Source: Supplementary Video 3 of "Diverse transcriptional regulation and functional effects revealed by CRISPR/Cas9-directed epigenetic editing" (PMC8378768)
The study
The authors use inactive Cas9 fused to the catalytic domain of the DNA methyltransferase DNMT3A, steered by guide RNAs, to target DNA methylation to the promoter of IGFBP2 in human cell lines, and test what this does to gene expression and cell behaviour.

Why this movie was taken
It is part of a live-imaging comparison of control and IGFBP2-targeted single-cell clones of MCF7, an epithelial breast cancer line. This is targeted clone 5 (old MCF7 batch), derived from cells transfected with dCas9-DNMT3A and IGFBP2 guides 3 and 6; the label reads C5_sgRNA3,6 (Pos2), one imaged position. Nuclei carry H2B-dendra2 (seen as green) and membranes carry MARCKS-mVenus (seen as yellow); the colour match is inferred from the methods. Single panel, confocal, 25x water objective, one frame every 12 min; clock in h:min from 00:00 to 14:36. Scale bar 100 µm. The last frame is black apart from its labels.

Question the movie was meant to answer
What shape do the cells of this clone have, and how do they move and divide over about 14 h?

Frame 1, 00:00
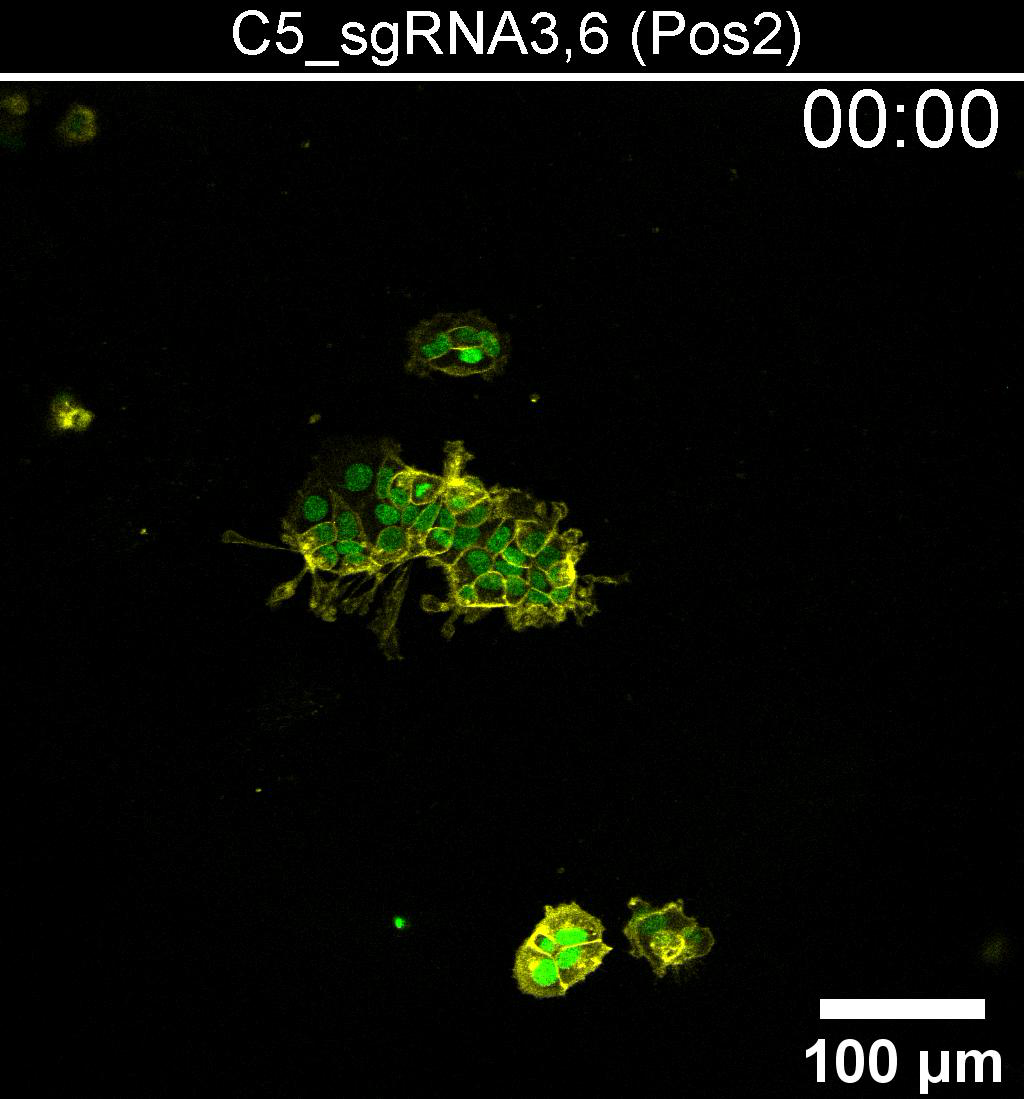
MCF7 cells are luminal breast cancer cells that keep an epithelial habit: in other work they hold together through E-cadherin junctions and grow as compact islands. This clone descends from cells in which dCas9-DNMT3A was aimed at the promoter of IGFBP2, a secreted protein that binds insulin-like growth factors and can also engage integrins, so silencing it could plausibly alter proliferation, adhesion or motility. H2B-dendra2 reports chromatin, and so division, while MARCKS-mVenus outlines cell borders and protrusions. One clone without its control cannot show that methylation causes any behaviour seen here.

At the start the cells are cohesive but active at their free edges. One island of a few dozen cells and several clusters of only a few cells share continuous membrane borders, and interior cells are tightly packed and polygonal. Rim cells push out ruffled sheets and long, thin processes, some ending in broadened tips, especially along one side of the large island; a still image cannot tell advancing protrusions from trailing, retracting ones. At one end, a few cells with large, round, widely spaced nuclei and faint membranes are probably spread flatter. Near the opposite margin from the long processes, a rounded cell holds compact, bright chromatin, probably a mitotic plate, so the population is likely cycling.

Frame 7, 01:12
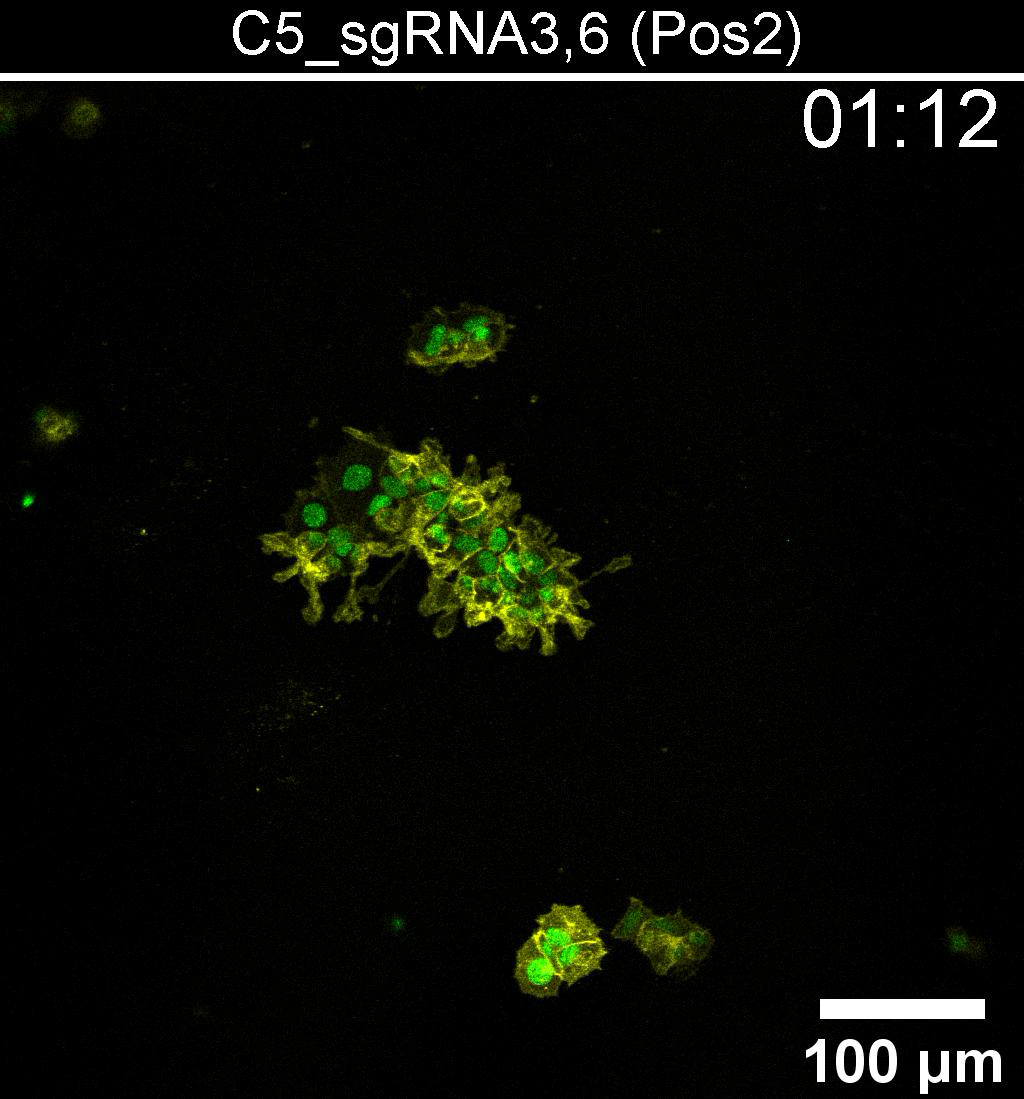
The rim cells keep remodelling their edges without carrying the island anywhere. The long process beside the flat cells persists until 00:48, then is largely withdrawn by 01:00. Such an abrupt loss suggests its tip adhesion let go and actomyosin tension pulled it in. Several thin processes beneath the island also shorten or vanish, whereas the process at the opposite end lengthens while its stalk stays thin. Rim cells elsewhere put out stubby, lobed sheets, and one slender arm reaches out beside the flat cells. This looks like actin-driven protrusion competing with weak or short-lived adhesion, so edge activity is not converted into net migration.

The nuclei of the flat cells barely move and the small clusters stay together, so cell-cell cohesion outlasts the edge turnover. Interior borders become less distinct, but a focus shift toward the substrate could cause this and exaggerate the lobes, so it is not evidence of junction loss.

The suspected mitotic cell probably goes through anaphase. At 00:12 its plate has given way to condensed chromatin in two touching cells, about 10 µm apart. Both masses become dim and irregular by 00:36, so I cannot follow them to daughter nuclei or exclude a failed division.

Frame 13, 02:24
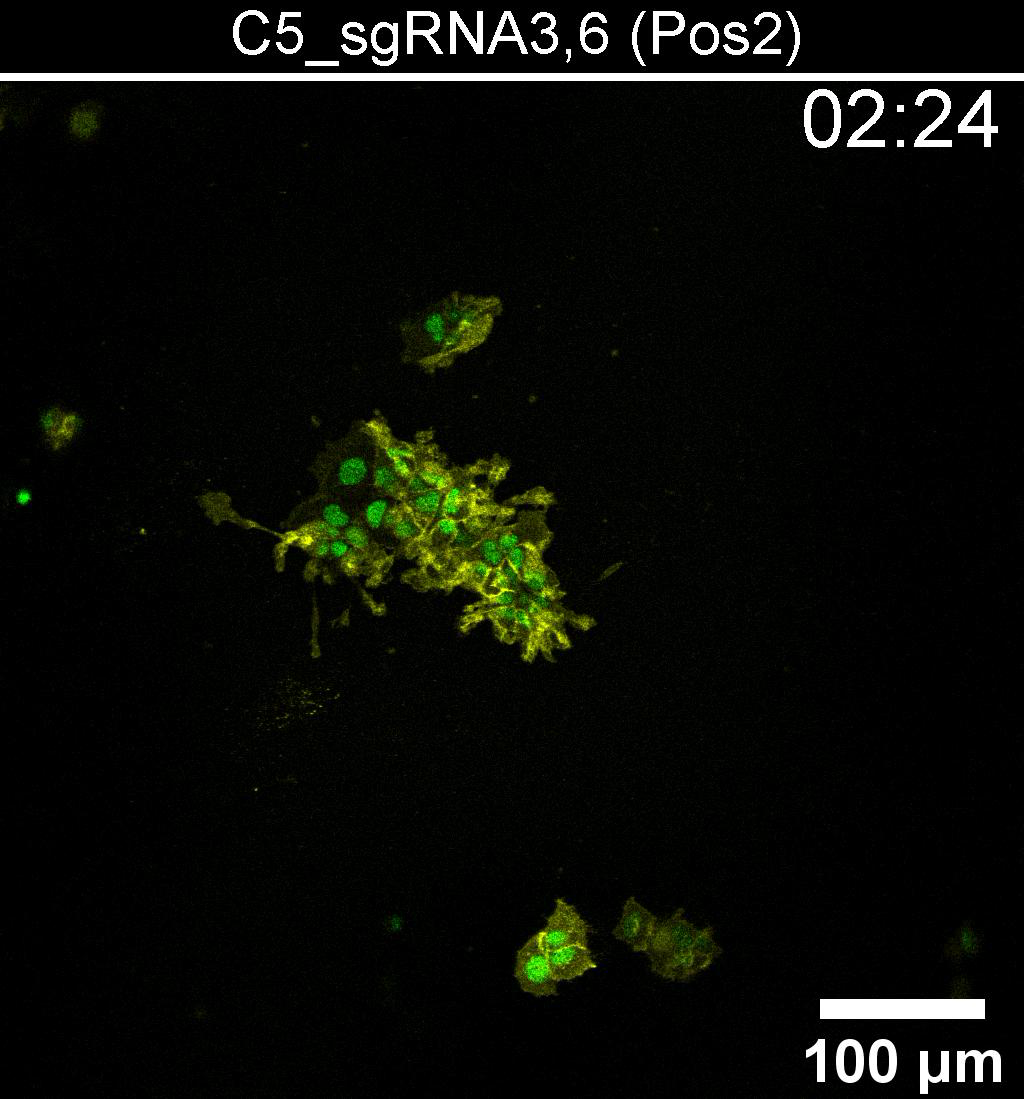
The rim cells still throw out long arms, but these now look like brief grips followed by stretching. Beside the flat cells, a lobed edge grows between 01:24 and 01:48 into an arm with a paddle-like tip. It stalls, then its tip reaches about 12 µm farther by 02:24 on a thinner stalk, while a neighbouring nucleus shifts a similar distance inward. The tip is probably anchored while the cell body contracts away from it. A process beneath the flat cells likewise lengthens and thins.

At the opposite end, the thin process fades to a membrane sliver with no visible link to the island. The stalk may have broken or left focus, but a tip left in place refines my earlier idea of weak adhesion: some tips may hold better than their stalks.

A second mitosis is likely near the margin where the first plate lay. A cell there has a rounded outline by 01:36, and at 02:00 it holds a compact, bent bar of chromatin nearly as bright as that plate. The chromatin is broader at 02:12 and drawn out by 02:24, but two separate daughters are not visible, and a dying cell could look similar. The small clusters reshape their margins without scattering, and the island stays put.

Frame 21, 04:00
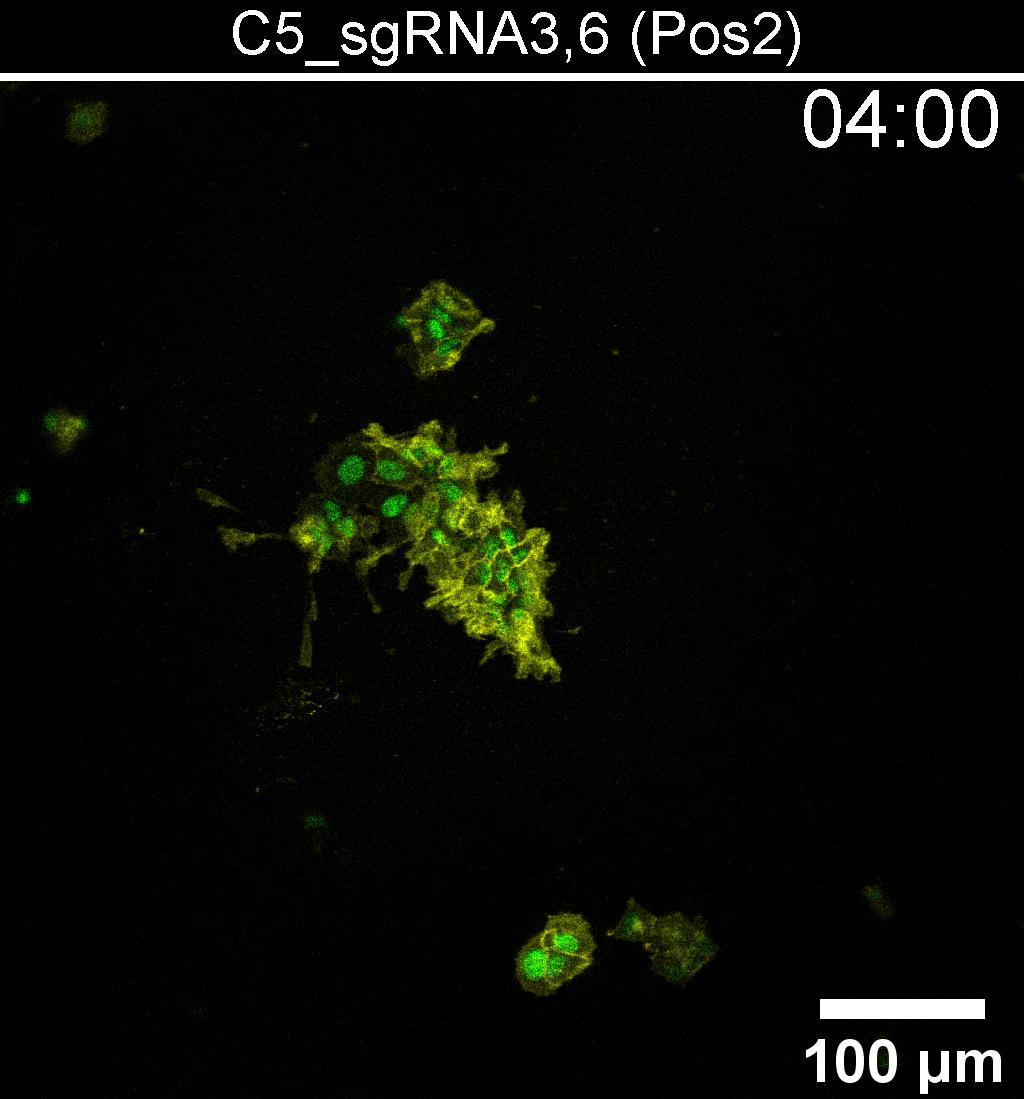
The rim cells keep making long arms, but an arm's fate seems to depend on whether its tip holds. On the island's side away from the flat cells, one arm reaches out by 03:00 and is withdrawn by 03:12, as expected when a tip lets go. Beside the flat cells, the paddle-tipped arm grows a second lobe partway along its stalk from 03:12, and by 04:00 its old tip lies as a sliver with no visible link. This second stranded tip supports adhesion outlasting the stalk, although a thin tether could be too dim to see. The earlier sliver has also disappeared.

The island again stays put, so cell-cell junctions probably restrain its members. Two faint, apparently solitary cells in the lower field instead travel roughly 80 and 60 µm, mostly after 03:12. They could be crawling freely, but their dimness and broadly shared direction leave loose attachment and drift possible. I see no clear mitosis.

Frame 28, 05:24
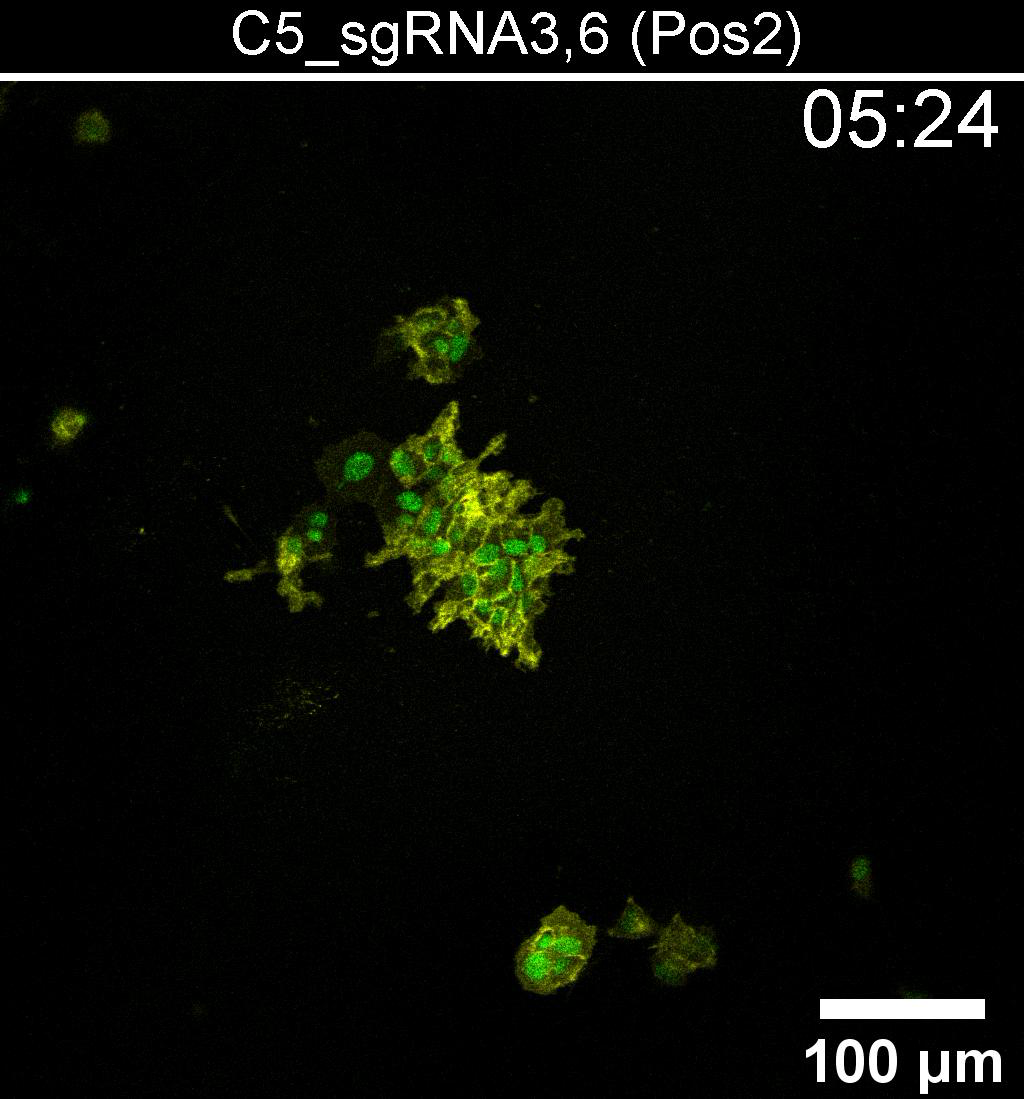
The island is starting to pull apart at its flat-cell end. The small group that bears the paddle-tipped arm moves outward, its nuclei shifting roughly 10 to 20 µm, while the flat cells nearest the main mass edge toward it. A gap opens from 04:24, and by 05:24 only the large, thin flat cell still seems to bridge the two sides. Pull from the group's anchored arms, opposed by contraction in the island, probably strained a weak junction; this qualifies my view that junctions restrain all members.

The stranded tip at 04:00 needs correcting: a fine tether shows from 04:12 to 05:24 as the tip thins and moves inward, so it was never cut loose. The long process beneath the group is gone by 04:12, another abrupt release, and a new lobe grows there.

Elsewhere, the island extends a spike toward the neighbouring cluster, halving the gap. Two faintly joined cells in the lower field separate. One of the faint travelling cells fades gradually between 04:36 and 05:12 after turning back only about 20 µm, so it more likely left the focal plane than detached. I see no clear mitosis.

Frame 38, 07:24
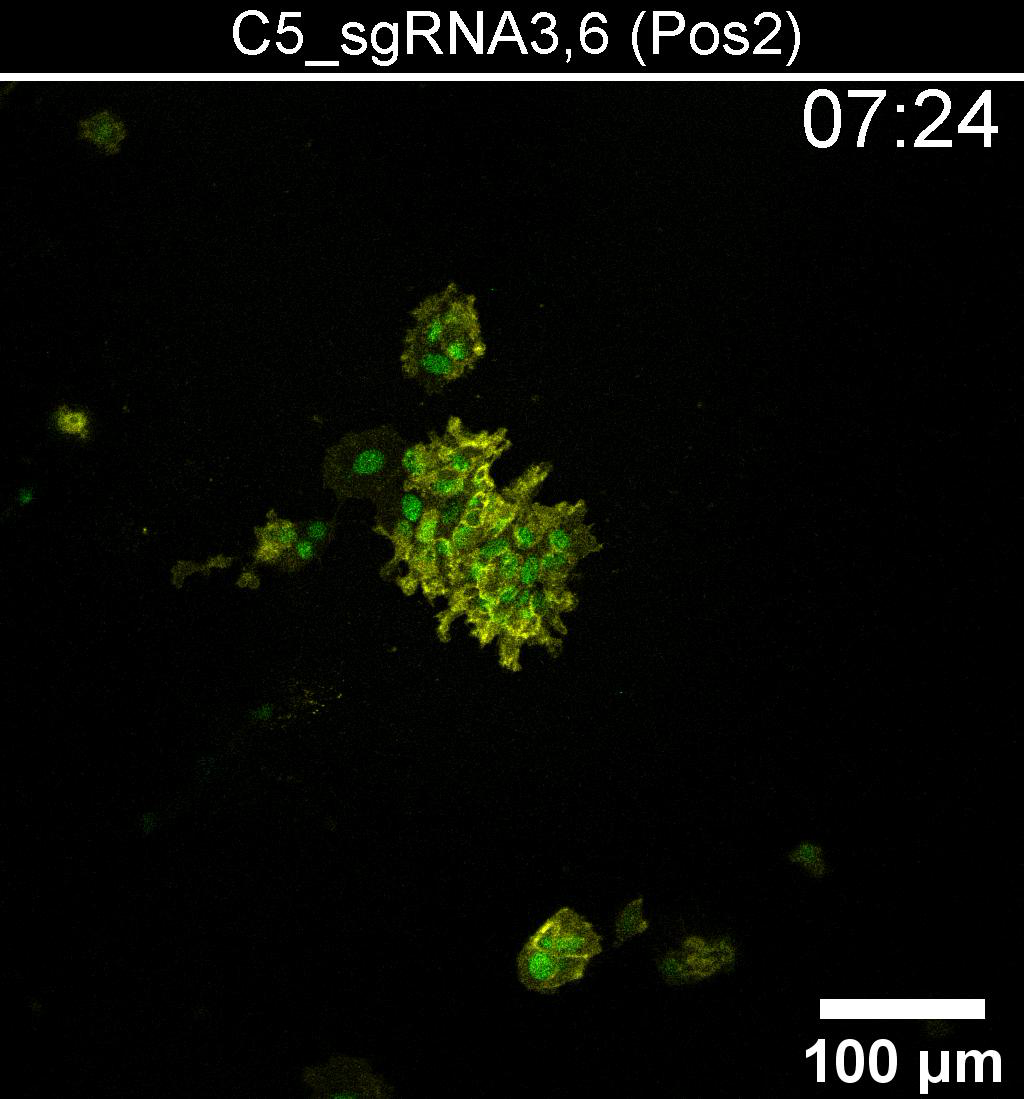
The partial split has stalled: the small group stays hooked to the large flat cell by a fine strand, and its nuclei creep only about 10 µm outward even though its arm advances about 30 µm, mostly before 05:48. The arm's stalk stretches thin, and by 07:24 its paddle lies apart without a visible link, although earlier a dim tether was revealed only later. Adhesion at the tip probably holds, but too little force reaches the cell bodies to overcome the junction behind them. The two sides also reach for each other: the group puts an arm back toward the island, and at 06:12 a thin island arm reaches across to the group. The island arm is gone by 06:24 and the group's by 06:48, so no lasting contact forms.

On the opposite margin, a rim cell spreads a broad, thin sheet from 05:48 to 07:00 before its edge turns jagged again. The spike toward the neighbouring cluster retracts by 05:48, and the two never join. A solitary cell in the lower field travels about 35 µm, as if less restrained without neighbours.

Below the group, a dim cell returns to view by 06:24 as one compact nucleus. By 06:48 two nuclei lie about 30 µm apart, joined by a thin membrane strand, and by 07:24 they are over 90 µm apart. A third faint nucleus lies between them and none shows mitotic chromatin, so several crawling cells are likelier than a division.

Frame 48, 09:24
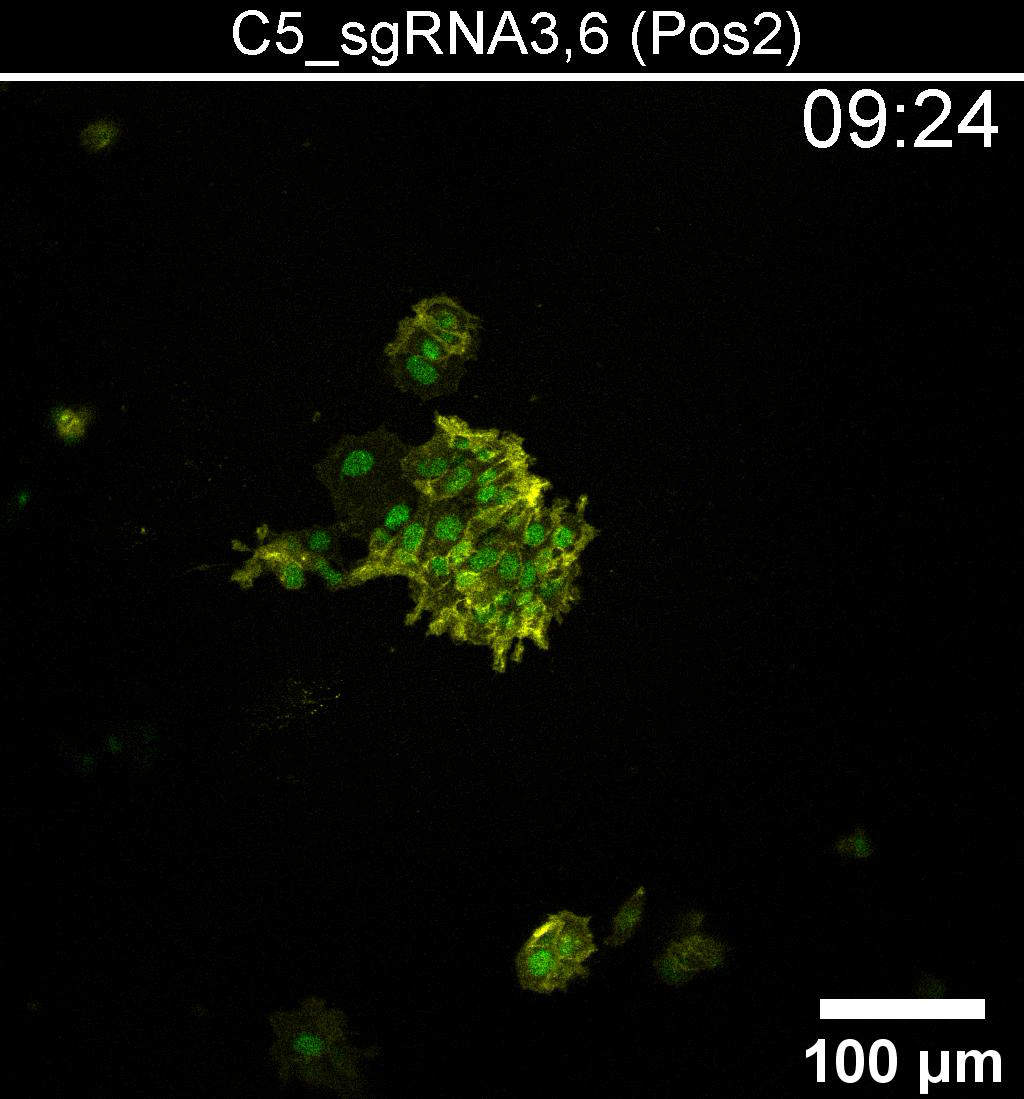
The split is partly reversing: the island and the small detached group reach back toward each other and appear to meet by 09:24. A rim cell sends out a broad arm from about 08:00. The gap shrinks from about 23 µm at 07:48 to about 5 µm at 08:48, wavers, and is nearly closed by 09:24, while an elongated nucleus of the group comes to lie beside the arm's tip. Actin-driven protrusion probably made the contact and E-cadherin may now secure it, but touching membranes do not prove a new junction.

The group's old paddle was not cut loose at 07:24: a tether is visible again from 07:36, and by 08:48 the tip has been drawn in and thinned to a faint streak. New lobes extend nearby by 08:24, so the group replaces a failing arm.

On the opposite margin, rim cells fill the deep notch from 08:24, compacting the island. A neighbouring-cluster cell spreads toward it without joining. A flat solitary cell travels about 40 µm into the lower field, again more mobile than its cohesive counterparts. I see no clear mitosis.

